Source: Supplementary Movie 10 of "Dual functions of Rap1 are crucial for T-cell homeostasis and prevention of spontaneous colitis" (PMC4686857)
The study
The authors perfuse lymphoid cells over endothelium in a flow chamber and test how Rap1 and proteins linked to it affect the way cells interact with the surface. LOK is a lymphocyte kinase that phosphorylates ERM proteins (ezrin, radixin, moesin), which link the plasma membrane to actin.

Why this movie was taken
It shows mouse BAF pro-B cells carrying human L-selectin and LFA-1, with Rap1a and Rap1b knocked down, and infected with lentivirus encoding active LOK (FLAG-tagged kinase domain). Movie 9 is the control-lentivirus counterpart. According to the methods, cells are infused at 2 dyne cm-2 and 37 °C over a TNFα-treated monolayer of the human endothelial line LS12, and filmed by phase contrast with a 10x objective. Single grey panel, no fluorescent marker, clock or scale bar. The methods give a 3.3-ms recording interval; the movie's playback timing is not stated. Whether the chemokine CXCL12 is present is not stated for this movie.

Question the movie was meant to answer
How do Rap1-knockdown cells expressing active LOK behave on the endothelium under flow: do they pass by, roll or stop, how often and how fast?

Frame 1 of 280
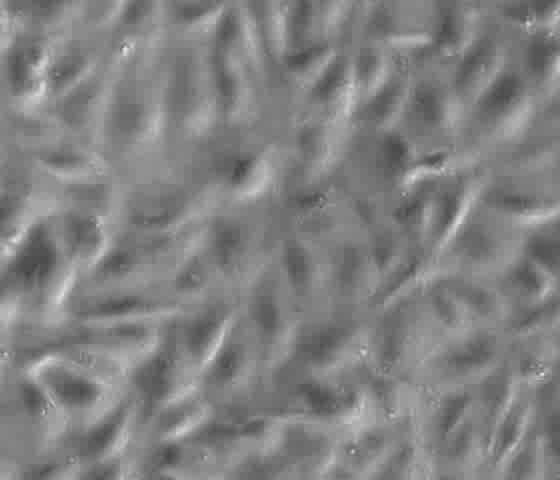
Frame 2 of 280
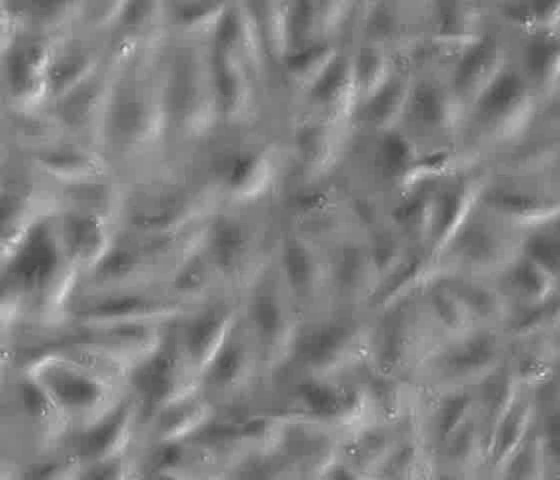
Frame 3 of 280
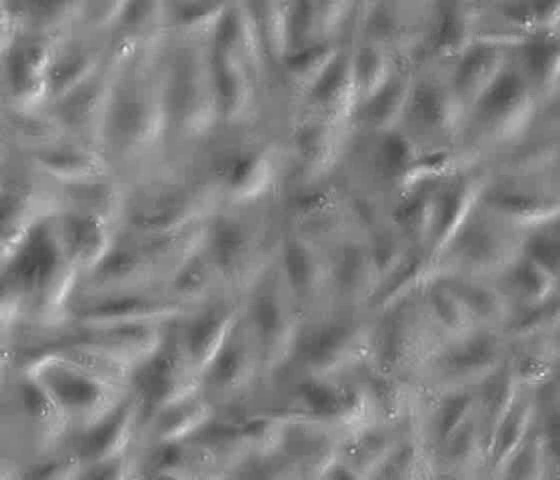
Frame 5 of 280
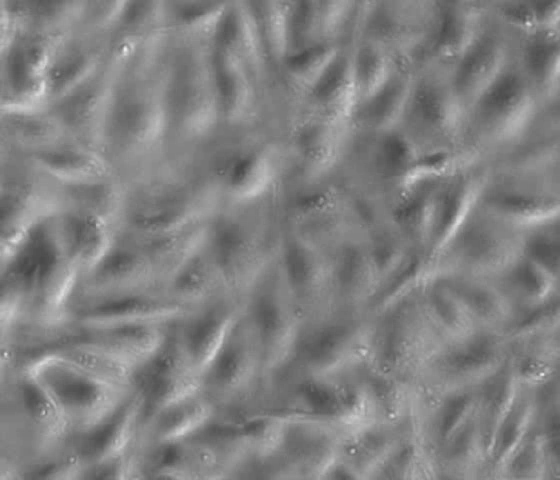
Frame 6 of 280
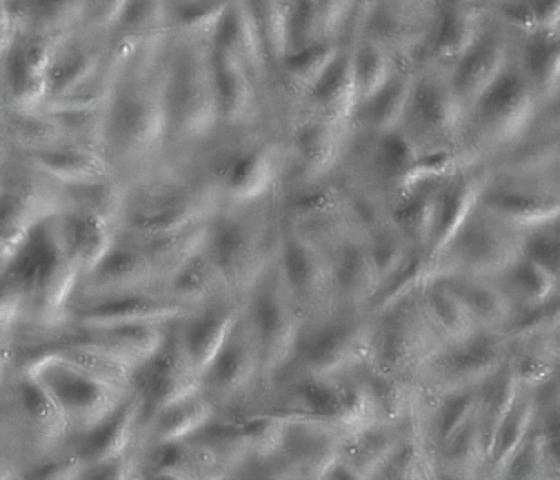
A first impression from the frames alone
Active LOK goes with near-loss of rolling in Rap1-depleted cells, which moves them back toward the Rap1-sufficient behaviour. In this movie about 55 cells pass as unbraked streaks and one rolls. The notes record at least a dozen rollers, about four at any moment, for Rap1-depleted cells with control virus over what looks like the same monolayer, with no more cells passing. They also record that Rap1-sufficient cells hardly roll (Movie 1). Rap1 is best known for activating LFA-1, so its loss would be expected to weaken adhesion. More rolling after its loss, countered by an ERM kinase, suggests that Rap1 also restrains rolling through LOK and ERM. One possible mechanism is that tighter membrane-cortex linkage makes membrane tethers harder to pull, so each bond carries more force. Lower L-selectin display or altered microvilli are alternatives. The mechanism is not visible here.

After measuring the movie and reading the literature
Rap1-depleted cells with active LOK rarely roll
In one movie pair, about 10-14 of 39 tracked cells lacking Rap1 rolled slowly along endothelium, but only 1 of 52 did when they also carried an active form of the kinase LOK, a result the source paper already plots and explains.

Some tests this claim needs cannot be run on movies: kinase-dead LOK, L-selectin and phospho-ERM levels in the active-LOK cells, tether force, and replicate clips. What follows is one movie per condition, plus the paper's data.

Lymphocytes roll when L-selectin bonds hold against flow. Rap1 is best known for activating the integrin LFA-1, so more rolling after its loss is at first surprising. In the active-LOK movie 1 of 52 tracked Rap1-depleted cells rolls, crossing in frames 42-121. With control virus, apparently over the same field, 14 of 39 tracks are slow, or 10 if only long ones count. Counting dwelling objects at fixed gates gives 6-11 against 1-2. More cells pass with active LOK, so supply is not the reason. The Rap1 half repeats: Movie 2 yields 18 slow tracks, Movie 1 none, though two intermediate passages are visible in Movie 1.

Several measurements weaken the comparison. Passers are slower in the control movie, about 21 against 25 pixels per frame, and a faster group is nearly missing. Flow, focal height or brief braking could differ. After rescaling for this, 11-12 slow tracks remain against 1 cell, so a modest flow difference is unlikely to be the whole cause, but it may enlarge the contrast. Many rollers also alternate slow and fast stretches, so the two classes are not sharply separate.

The cause is supported by the paper rather than by the movie. Rap1-depleted cells have low ERM phosphorylation and LOK activity, LOK associates with Rap1-GDP, and rolling needs L-selectin but not LFA-1. Phosphomimetic ezrin acts like active LOK. That ERM-limited tethers explain these particular cells is inference. Nor is the return to the Rap1-sufficient state complete in the plotted data: about 3.5 interactions with active LOK against about 1.5 in control cells, from separate experiments.

The result is not new. The paper reports it with these two movies, plots it in Fig. 6b,c, and draws the mechanism in Supplementary Fig. 7. The only remainder is size: about a 10- to 14-fold fall in slow rollers here, against 1.6-fold for all interactions on endothelium in Fig. 6c. A chosen clip, unequal flow or a wider rolling class could explain that. The stated 3.3-ms interval also looks about tenfold too short for this movie, by inference from plausible speeds. The finding is confirmed, explained in the source and of low interest.

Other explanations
1. Lower surface L-selectin or altered microvilli. For: L-selectin on AcLOK BAF cells not shown in what I read. Against: T567E ezrin acts the same way; CXCR3 and alpha4beta7 unchanged in AcLOK TEM cells that also roll less on MadCAM-1 (different cells and ligand). About 15% as main cause.
2. Different flow or focal height between movies. For: passers 15-25% faster in Movie 10, plus an extra fast group. Against: 11-12 slow tracks remain after rescaling Movie 9; Fig. 6c agrees in direction. Rescaling does not model bond force, which also depends on shear. About 5% as whole cause; about 40% as a contributor to the size of the contrast.
3. Brief braking of Movie 9 passers. For: rollers there alternate slow and fast stretches. Against: does not readily explain the missing 40-45 px/frame group. It is part of the same adhesion effect; not separable from rival 2.
4. Striking clip. For: rollers fall about 10- to 14-fold here, against about 1.6-fold in Fig. 6c; the figure's class may include faster contacts. About 50% as a contributor.
5. Changed monolayer. For: a rounded cell in Movie 9 is absent from Movie 10; run order unknown. Against: otherwise similar field. Under 5%.

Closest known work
PMC4686857 (source paper, opened): same cells, construct, assay, conclusion and mechanism. What is left as new: only the larger contrast in this clip, which is not a robust finding.
PMC3585410 (opened, selected passages): T cells lacking ezrin/moesin have impaired adhesion and homing but similar diapedesis under flow; no LOK, Rap1 or L-selectin rolling result in those passages. 
PMC5400502 (opened, selected passages): biochemistry of ezrin activation by LOK, and credits earlier work with LOK as the lymphocyte ezrin kinase; the searched words 'rolling' and 'Rap1' returned no result passage.
PMC3257010, Liu et al. 2012 (not available; title only): active ezrin raises membrane tension and impedes transmigration. 
PMC8230032 (search result only): review of neutrophil tethers.

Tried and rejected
Fewer cells entering: rejected. Detector missing rollers: rejected, gates and kymographs agree with tracking and find Movie 10's one roller. Exposure or frame-interval difference: rejected, streak length for a given step is about the same. Flow difference as whole cause: unlikely after rescaling. Equal flow: could not be upheld. Exact count of 14 Movie 9 rollers: narrowed to about 10-14 because tracks break.

